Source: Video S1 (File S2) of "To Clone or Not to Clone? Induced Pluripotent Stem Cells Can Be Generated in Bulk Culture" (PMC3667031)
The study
The authors reprogram human dermal fibroblasts into induced pluripotent stem cells (iPSCs) with episomal plasmids. They compare lines started from a single hand-picked colony (clonal) with lines started by harvesting all initial colonies of a well together (bulk culture), looking at morphology, marker and gene expression, and in vitro differentiation.

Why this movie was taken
It belongs to the embryoid body differentiation assay and shows cells derived from bulk-cultured iPSCs. iPSCs were detached, kept for about one week in ultra-low-attachment plates in serum-containing medium without bFGF, then plated on gelatine-coated plastic and left to attach for about 10 days; the movie is presumably from the end of this period, though its exact day is not stated. It is a single greyscale transmitted-light view (phase-contrast appearance) with no fluorescent marker described. The file has 243 frames, about 148 of them distinct, 640 by 480 pixels. Donor, frame interval and scale are not given, and no clock or scale bar is visible in the frames supplied.

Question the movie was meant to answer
What do the attached, differentiating cells look like, and what, if anything, do they do during the recording?

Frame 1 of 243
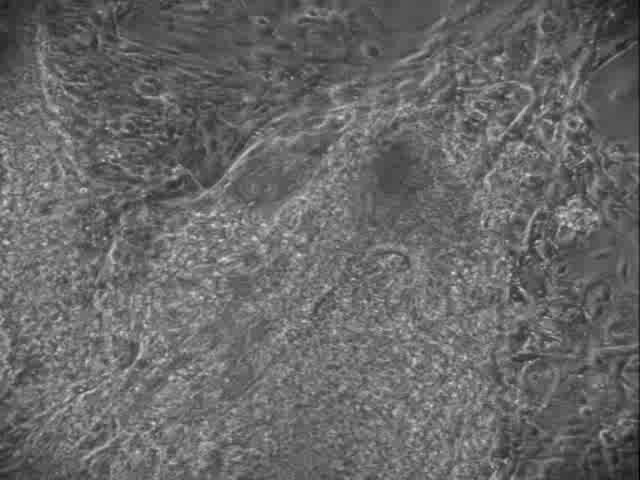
The embryoid body has attached and spread into a mixed tissue, the expected result once iPSCs lose bFGF, aggregate in serum and then settle on gelatine. Without the signal that sustains pluripotency, cells in such aggregates exchange their own Wnt, BMP and Nodal-type cues and, in other work, form derivatives of all three germ layers in no fixed layout. Here small, tightly packed cells build a thick, granular sheet across the centre and lower field, so dense that single borders are hard to trace. Elongated cells or matrix bundles run along its upper edge as taut, curved strands, which suggests a tissue under tension, while flatter, more separate cells spread at the thin margin to the right, with nearly cell-free gaps between them.

Phase contrast reports thickness and texture, not lineage, so mesenchymal strands and an epithelial or mesodermal sheet are only guesses. The recording can test function: serum-differentiated embryoid bodies often contain cardiomyocytes, whose spontaneous action potentials release calcium and drive rhythmic actomyosin shortening that tugs on neighbours. Slow migration or no motion would argue for other fates, or for immature cells. One still frame shows an established, heterogeneous outgrowth, but cannot yet show whether any of it contracts.

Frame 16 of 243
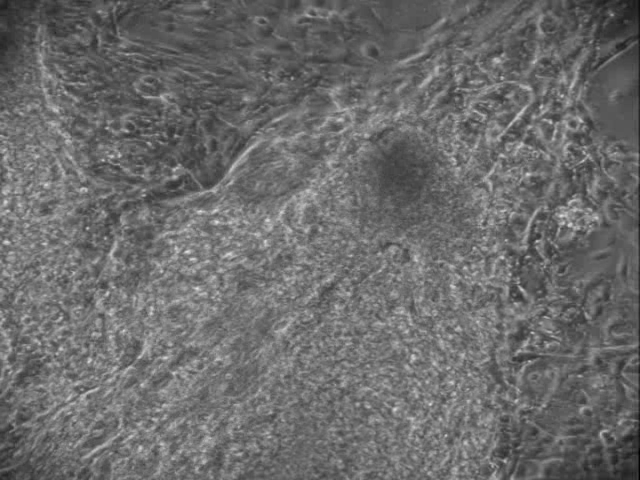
The central sheet probably makes its first visible contraction here, and its parts do not all move together. It stays still until frame 13; at frame 14 the streaked tissue and curved strand in the lower left are drawn farthest, up the diagonal, while the arched fold narrows, the groove beside it moves up toward the dense dark patch, and tissue above the patch moves down toward it. By frame 16 the lower left is already about halfway back, but the fold and the tissue just beneath the patch are still moving inward. The patch darkens relative to its surroundings, as expected if tissue bunches and thickens there. Cells at the thin right margin hold their positions, which argues against stage movement.

A quiet interval followed by a sudden, local pull fits coupled cardiomyocytes: calcium entry triggers further release from internal stores, and myosin shortens the sarcomeres while passive neighbours are dragged along. That mechanism is inferred. The order suggests that the lower-left tissue pulls first and the patch region follows, or that load passes slowly between them. Smooth or skeletal muscle-like cells are also possible, so relaxation and regular repetition are needed to support a heartbeat-like rhythm.

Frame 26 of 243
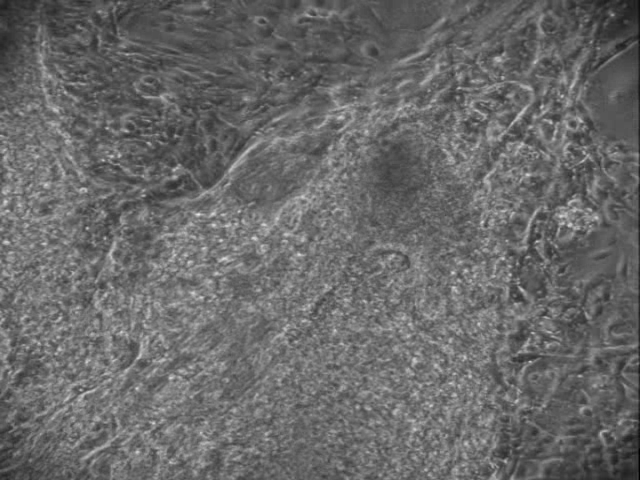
The contracted tissue relaxes, completing one contraction-relaxation cycle. By frame 19 the arched fold has widened again, the groove beside it has dropped back away from the dense patch, and the oval area beneath the taut strand has broadened. The patch itself pales, which fits thick tissue spreading out again, although a small focus change as it sinks could add to this. From frame 19 to 26 the sheet then rests, with no clear further movement, and the thin right margin stays in place throughout.

This quick reversal makes migration or lasting tissue contracture unlikely. If these are cardiomyocytes, calcium is probably being pumped back into the internal stores and out of the cells, so myosin lets go of actin while stretched matrix and passive neighbours pull the sheet back. A brief twitch followed by rest suits cardiac-like muscle, but skeletal-type cells can also twitch, and a rhythm needs a second beat.

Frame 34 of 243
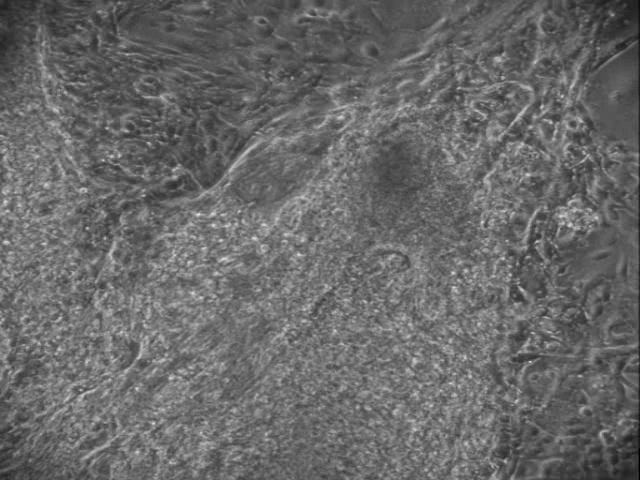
The tissue stays at rest, with no second contraction yet. The arched fold, the groove beside it and the oval area under the taut strand hold their relaxed positions from frame 26 to 34, and the dense patch shows only slight changes in grain, no larger than compression could cause. The rest since frame 19 has therefore outlasted the whole twitch, which took about six frames or fewer, although repeated frames in the file make this a rough comparison. The lack of drift suggests that the sheet recoiled elastically to a stable resting length and that little migration occurs on this timescale.

If these are cardiomyocytes, this is their diastole: calcium is low, the stores are refilling, and in other iPSC-derived cardiomyocytes, pacemaker currents and small calcium releases slowly bring the membrane back to threshold. None of this shows in transmitted light, so a single isolated twitch remains possible until another beat appears.

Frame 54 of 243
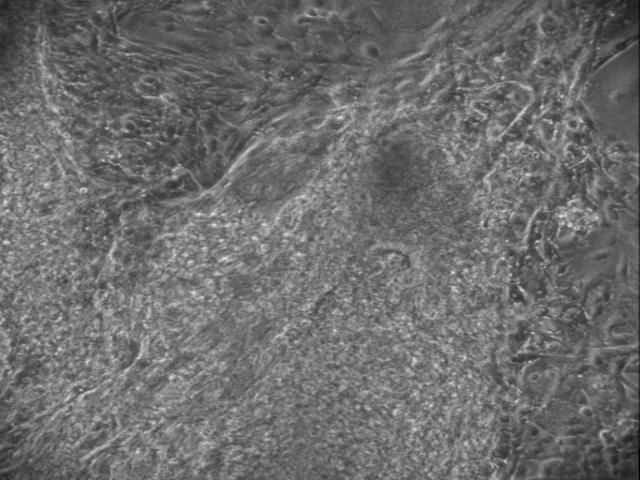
The tissue contracts a second time, so the first twitch was not an isolated event. The sheet rests until about frame 46 and is fully displaced by frame 49: the arched fold narrows, the groove moves up the diagonal, the dense patch darkens with a sharper upper rim, and the lower-left tissue again moves about twice as far as the fold. By frame 51 the lower left has returned most of the way, while the fold and the tissue beneath the patch are still more than half displaced; by frame 54 relaxation is largely complete, and the thin right margin again holds still. The beats lie roughly 35 frames apart, although held frames make that spacing uncertain by a few frames.

The same region shortens in the same way, with the lower left again ahead of the patch side, so the same contractile cells are probably recruited in a similar order, perhaps coupled through gap junctions. Recurrence after a long rest strengthens the case for spontaneously active cardiomyocytes, whose pacemaker currents could trigger each calcium release. Still, two beats give only one interval: regularity needs a third, perhaps near frame 84, and skeletal-type or smooth muscle is not excluded without markers.

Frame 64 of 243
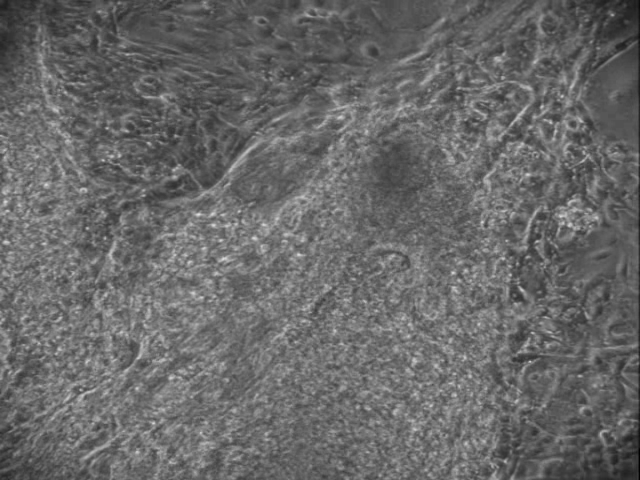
The tissue rests again after its second contraction, and no further beat occurs by frame 64. The arched fold, the nearby groove and the oval area under the taut strand hold their positions from frame 54 onward, and the dense patch changes only slightly in grain, no more than compression could cause. Relaxation was therefore essentially finished by frame 54, and the sheet shows no visible lasting shortening from the twitch.

No smaller twitch follows the main one, so each contraction so far stands alone rather than opening a burst or a sustained contracture. If these are cardiomyocytes, that suggests one triggered calcium release per beat followed by effective clearance, although weak after-contractions or calcium changes without movement would go unseen here. The rest is still shorter than the one before the second beat, so it does not yet test whether the rhythm is regular.

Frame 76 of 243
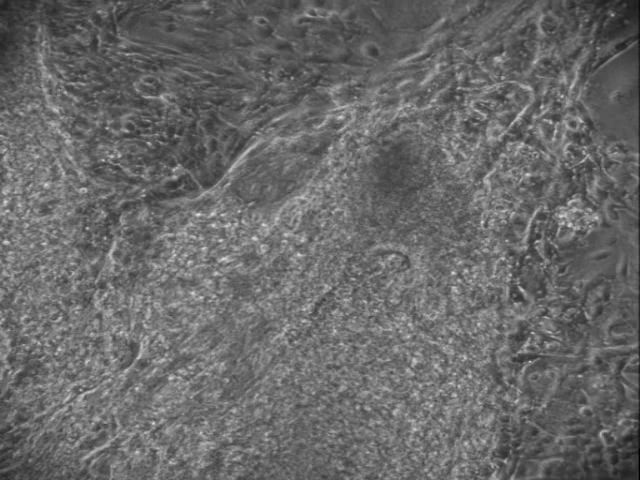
The tissue stays at rest, with no third contraction by frame 76. The arched fold, the groove beside it and the oval area under the taut strand keep the same positions from frame 64 onward, and the sheet farther left of the fold also stays still apart from faint changes in grain that compression could cause. The quiet period since frame 54 is still somewhat shorter than the roughly 28-frame rest between the first two beats, so a missing beat here does not count against a regular rhythm.

No other part of the outgrowth twitches out of step during this pause. If several separate groups of cardiomyocytes were beating at their own rates, some would probably have moved by now, so the visible activity more likely comes from one contractile region, or from groups coupled tightly enough to fire together. Weak or very slow foci could still be missed.

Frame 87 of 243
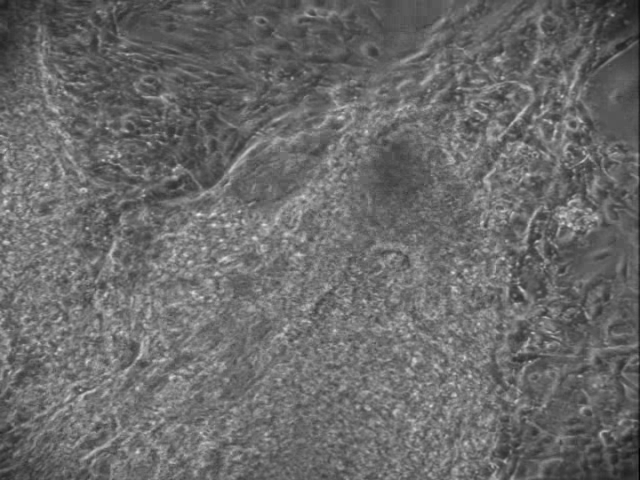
The tissue contracts a third time, which now supports a fairly regular rhythm. The sheet rests through frame 80, and at frame 81 the dense patch darkens relative to its surroundings while the fold and groove move up toward it. By frame 85 these structures are almost back, and by frame 87 they hold their resting positions, with some grain still softened by compression. Onsets fall near frames 14, 49 and 81, and since held frames blur each by up to about three frames, both intervals could be about 33 frames.

Frame 81 catches the contraction while it is still building. The streaked tissue and curved strand in the lower left have already made most of their usual shift up the diagonal, but the fold and groove have made only about half of theirs, and the tissue just left of the fold is briefly drawn the other way, down toward the lower left. The pull therefore starts along the lower-left diagonal rather than at the patch, so contractile cells probably extend through this area instead of being passively dragged by the patch. Fast onset and repeatable spacing favour a pacemaker driving electrically coupled cardiomyocytes, though rhythmic skeletal-type twitching remains possible without markers.

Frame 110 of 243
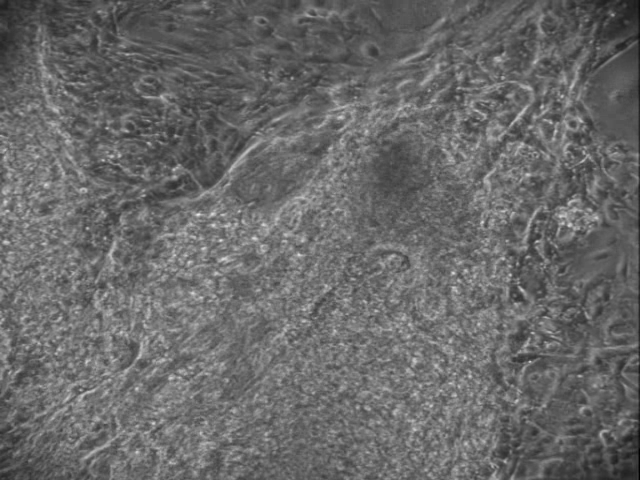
The tissue rests again after its third contraction, with no further beat by frame 110. The arched fold, its groove and the oval area under the taut strand hold the same positions from frame 87 onward, and the dense patch changes only in fine grain, which compression could explain. The strand in the lower left part of the sheet, which the third beat had pulled, also lies still. After three pulls the sheet shows no obvious accumulated shortening, so its passive stretch seems to restore the same resting length each time.

No early or extra twitch breaks the pause, which fits one dominant pacemaker if these are cardiomyocytes. Their membranes would probably be drifting back toward threshold now, but that is not visible here. With onsets about 32–33 frames apart, the next beat should begin near frame 113 or 114, so this rest agrees with the rhythm without yet testing it.

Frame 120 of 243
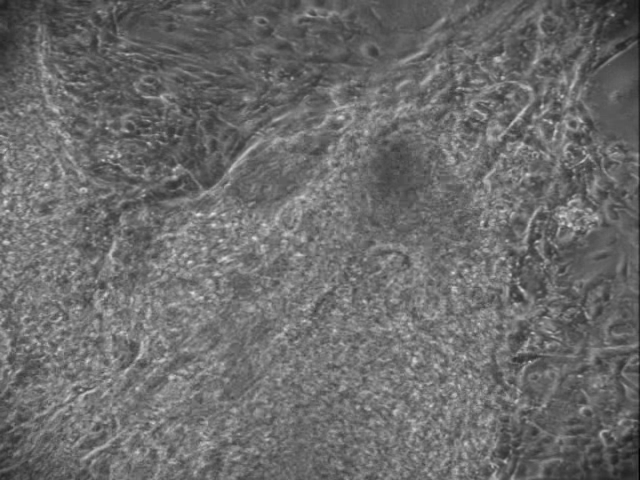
The tissue contracts a fourth time, on schedule, so the steady rhythm has now passed a test set in advance. Contraction is already under way at frame 113: the dense patch is darker, the arched fold is narrower, and the groove is drawn up along the diagonal toward the patch, while the lower-left tissue has moved about twice as far as the fold. By frame 117 the fold and groove are almost back, and they rest through frame 120, with finer grain still smoothed by compression. With onsets near frames 14, 49, 81 and 113, the intervals could all be about 33 frames, though held frames limit precision.

The field of movement at frame 113 closely matches that at frame 14, suggesting a stable path of excitation through the same contractile cells. Such regularity favours cardiomyocytes, in which a pacemaker group probably reaches threshold after each similar recovery period and excites its neighbours through gap junctions. The lower left has led where the order could be seen, but that need not be where the electrical beat starts: in sheets of iPSC-derived cardiomyocytes the order of contraction did not always follow the order of excitation (PMC7511828). Rhythmically driven skeletal or smooth muscle-like cells are less likely but not excluded.

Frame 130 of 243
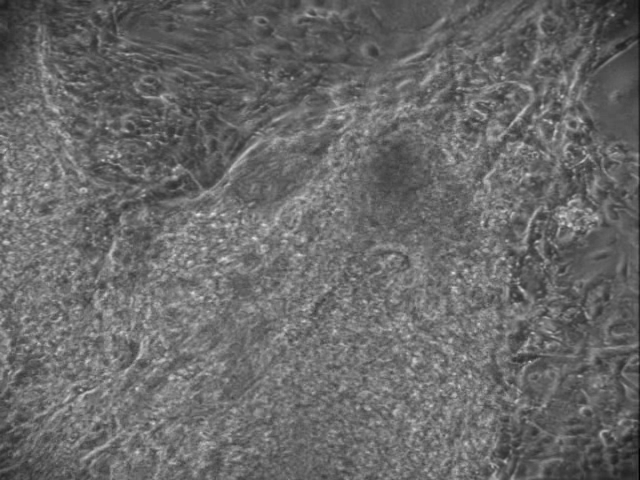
The tissue is back at rest after its fourth contraction, and no extra beat appears by frame 130. The arched fold, the groove beside it and the oval area under the taut strand hold their positions from frame 120 onward. The dense patch changes only faintly in grain, within what compression could cause.

Each cycle so far spends roughly six of about 32 frames in visible movement, so the sheet is relaxed for most of the time, while its edge strand stays taut. If these are cardiomyocytes, that long pause would give calcium pumps time to clear the cytoplasm and channels time to recover from inactivation, which could help explain why successive twitches look alike. Without a known frame interval, this ratio cannot be turned into a beat rate. The rest is still well short of a full cycle; at the same rhythm the fifth contraction should begin near frames 143–145.

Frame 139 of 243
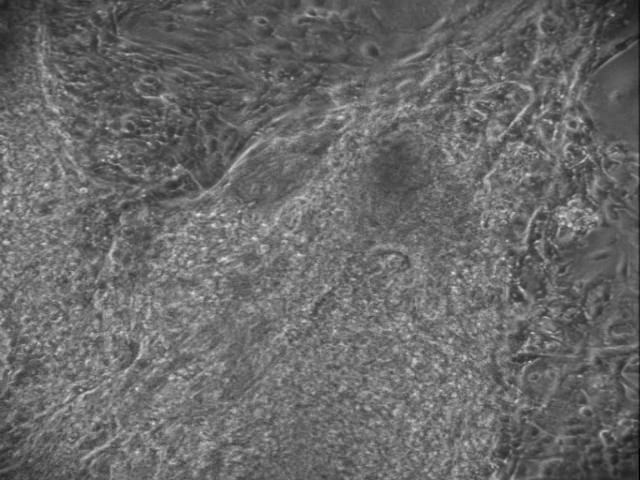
The tissue stays at rest late in its fourth pause, with no fifth contraction by frame 139. The arched fold, the groove beside it and the oval area under the taut strand hold their positions from frame 130 onward, and the streaked tissue and curved strand in the lower left of the sheet also stay still, apart from grain changes that compression could cause.

The sheet shows no slow tightening as the expected beat approaches, so force seems to switch on abruptly rather than build up. If these are cardiomyocytes, that fits a threshold system: pacemaker currents could already be depolarizing the membrane, but cytoplasmic calcium would remain too low for troponin to expose actin to myosin until an action potential triggers bulk release. This electrical preparation is invisible here. The pause agrees with the earlier rests, and the prediction of a beat near frames 143–145 remains untested.

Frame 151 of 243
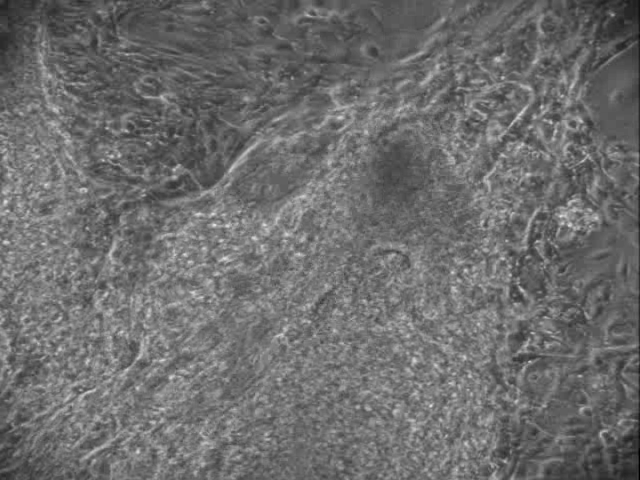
The tissue contracts a fifth time, within the predicted window, so the rhythm has now passed a second advance test. The sheet is at rest through frame 142, and frame 143 catches the very first movement: the lower-left tissue edges up the diagonal while the band left of the arched fold edges down toward it, with the fold, groove and patch still in place. By frame 145 the dense patch is darker and more compact, the fold has narrowed, and the groove has moved up along the diagonal toward the patch. By frame 149 most of this has reversed, and at frame 151 the fold and groove lie near their resting positions. Frames 145 to 147 are held copies, so they do not show a sustained contraction.

Two areas that first approach each other imply that the tissue between them, along the diagonal, shortens first. That band then reverses and is carried up toward the patch, so the patch region probably adds its own pull a moment later. The groove, farther from the patch, also moves slightly more than the fold, and the lower left about twice as far, which a pull from the patch alone would not readily explain. Five similar twitches further favour pacemaker-driven cardiomyocytes, though markers are still needed.

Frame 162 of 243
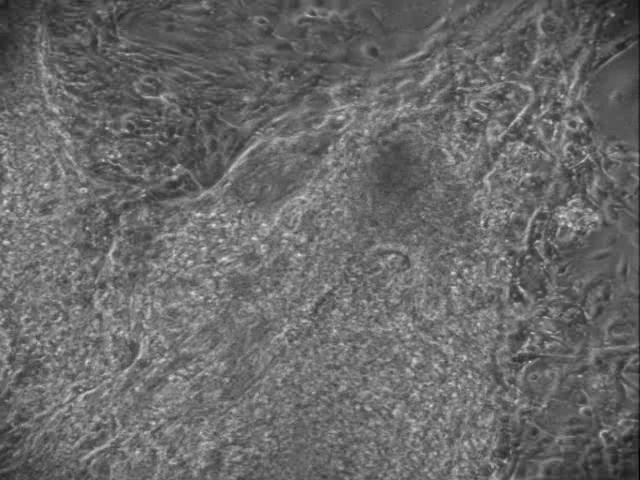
The tissue rests after its fifth contraction, and no extra or delayed twitch appears by frame 162. At frame 151 the arched fold and groove were already close to their resting positions, and they hold there from frame 153 onward. The oval area under the taut strand and the strand in the lower left of the sheet also stay still, and the dense patch regains only fine grain, which is probably compression recovering.

Five pulls have now ended in the same resting shape, so the attachments to the substrate and neighbours seem to bear the repeated load without visible slipping or tearing. If these are cardiomyocytes, their mitochondria are presumably supplying enough ATP for both the myosin cycle and calcium removal, since a shortfall would tend to slow or prevent relaxation. At the same rhythm, the sixth beat should begin near frames 175–177, so this pause does not yet test it.

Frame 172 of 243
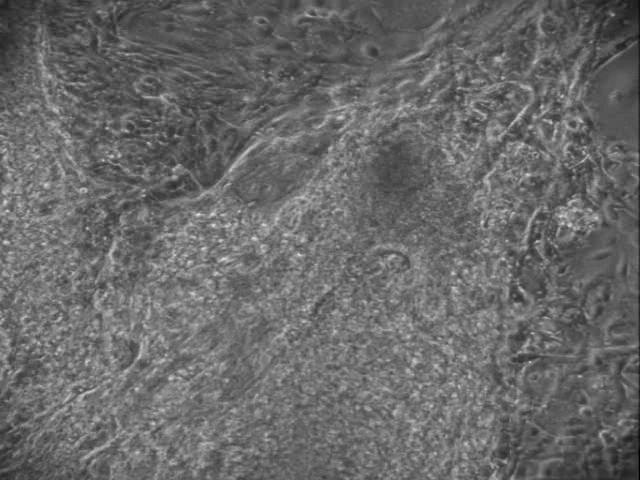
The tissue stays at rest late in its fifth pause, with no sixth contraction by frame 172. The arched fold, the groove beside it, the streaked tissue along the diagonal and the curved strand in the lower left of the sheet all hold their positions from frame 162 onward. The dense patch shows only faint grain changes, within what compression could cause.

This quiet agrees with the earlier rests, but does not yet test the rhythm, since the next beat is expected near frames 175–177. Its timing will also be informative: if these are cardiomyocytes, pacemaker currents and calcium cycling are temperature-sensitive, so a culture cooling on the microscope would probably lengthen its pauses. The five onsets so far show no clear lengthening, although repeated frames could hide a small drift, so the cells' pacing conditions appear stable over this recording.

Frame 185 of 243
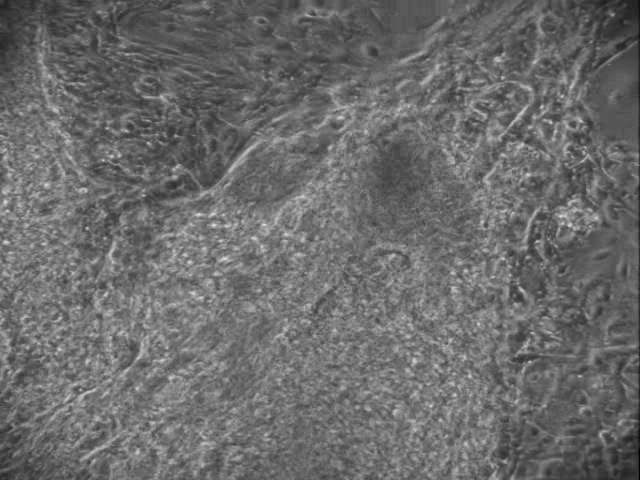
The tissue contracts a sixth time, again close to the predicted time. The sheet is still at rest at frame 176. At frame 177 the lower-left tissue and the band left of the arched fold edge toward each other, as they did at the start of the fifth beat, while the fold, groove and patch have hardly moved. By frame 179 the dense patch is darker, the fold is narrower, the groove and the lower-left curved strand have moved up along the diagonal, and the band has reversed direction toward the patch. By frame 183 the fold and groove have largely returned, and they hold there at frame 185, while the right margin stays still throughout.

The average spacing over five cycles is near 33 frames, with no clear slowing, so the pacing conditions seem stable. The repeated first movement strengthens the reading that contraction begins along the diagonal and only then recruits the patch region. If these are cardiomyocytes, each pacemaker discharge probably spreads through gap junctions across this same coupled network, though early movement marks early shortening, not necessarily the first cell to fire. Movement alone still cannot identify the muscle type.

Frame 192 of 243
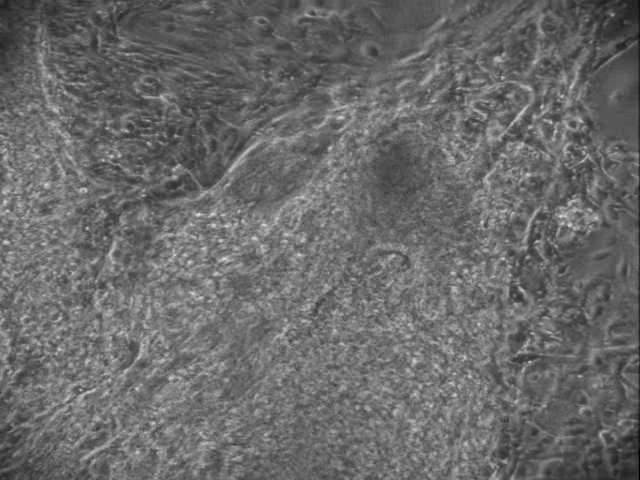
The tissue rests after its sixth contraction, with no further beat by frame 192. The arched fold, the groove beside it and the curved strand in the lower left of the sheet hold essentially the same positions from frame 185 onward, so relaxation was already nearly complete. The dense patch changes only in fine grain, within what compression could cause.

Six beats have now been followed by a return to much the same shape, with no sign of slower relaxation or a stretch of residual tension. If these are cardiomyocytes, the calcium released at each beat is probably being removed almost completely before the next, mainly back into the stores and partly by sodium-calcium exchange. Progressive calcium overload would tend to leave the sheet partly shortened or produce after-contractions, and neither is visible. At the same rhythm, the seventh beat should begin near frames 209–212, so this early pause does not yet test it.

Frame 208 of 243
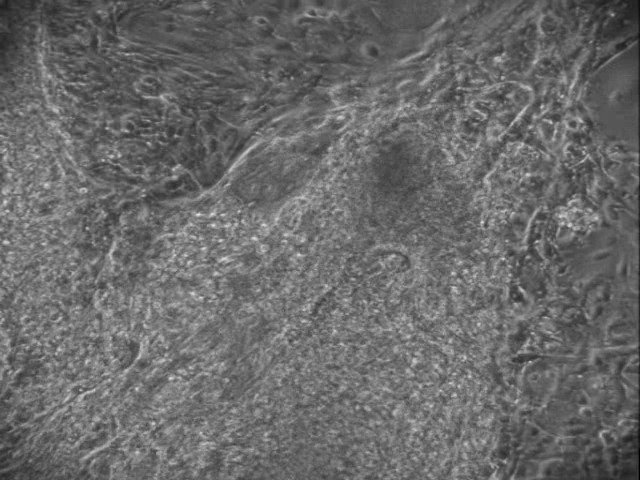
The tissue stays at rest through the sixth pause, with no seventh contraction by frame 208. The arched fold, the groove beside it, the oval area under the taut strand and the curved strand in the lower left of the sheet all hold their positions from frame 192 onward, while the dense patch regains only fine grain, within what compression could cause. The beat is expected near frames 209–212, so this pause agrees with the rhythm without yet testing it.

If these are cardiomyocytes, repeated firing after such quiet rests need not mean that the tissue contains true nodal cells. In other work, even working-type iPSC-derived cardiomyocytes are often spontaneously active, which is largely put down to too little of the inward-rectifier potassium current that keeps adult ventricular cells silent (PMC10751953), although in some preparations that current reaches adult levels (PMC5918194). Pacemaker currents and calcium leaving through sodium-calcium exchange could then slowly bring them to threshold. Whether this network is driven by nodal-like cells or by immature working-type cells cannot be told from movement.

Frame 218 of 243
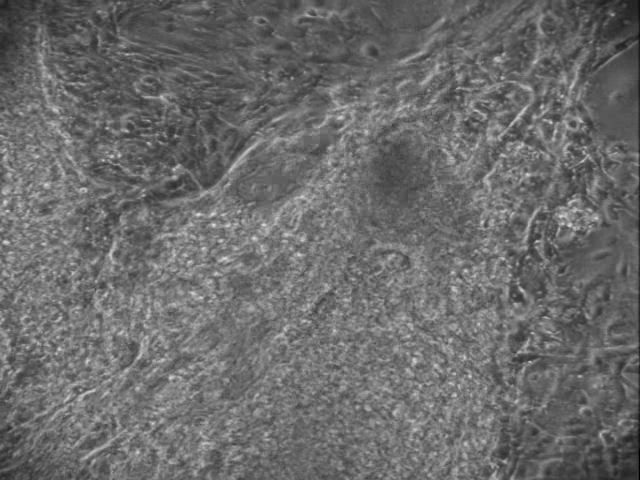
The tissue contracts a seventh time within the predicted window, and this beat shows the order in which its parts shorten. At frame 210 the lower-left tissue has already made most of its shift up the diagonal, while the groove and arched fold are only about halfway and the band left of the fold is drawn down toward the lower left. By frame 212 the lower-left strand is already falling back, yet the groove and fold have moved farther, the fold is narrower, and the band has reversed and risen toward the patch. Most of this has relaxed by frame 215, and the fold and groove hold through frame 218.

So contraction advances from the lower-left diagonal toward the patch, with a lag of about two or three frames in a cycle of about 33. Because the band moves first one way and then past its resting place the other way, passive drag from a single contractile site is unlikely: two areas probably shorten in turn. If these are cardiomyocytes, excitation may spread across the sheet through gap junctions, or all may fire nearly together and differ in how fast calcium release and load let them shorten; contraction order need not match electrical order (PMC7511828). Six cycles average about 33 frames, supporting stable pacing; muscle identity still needs markers.

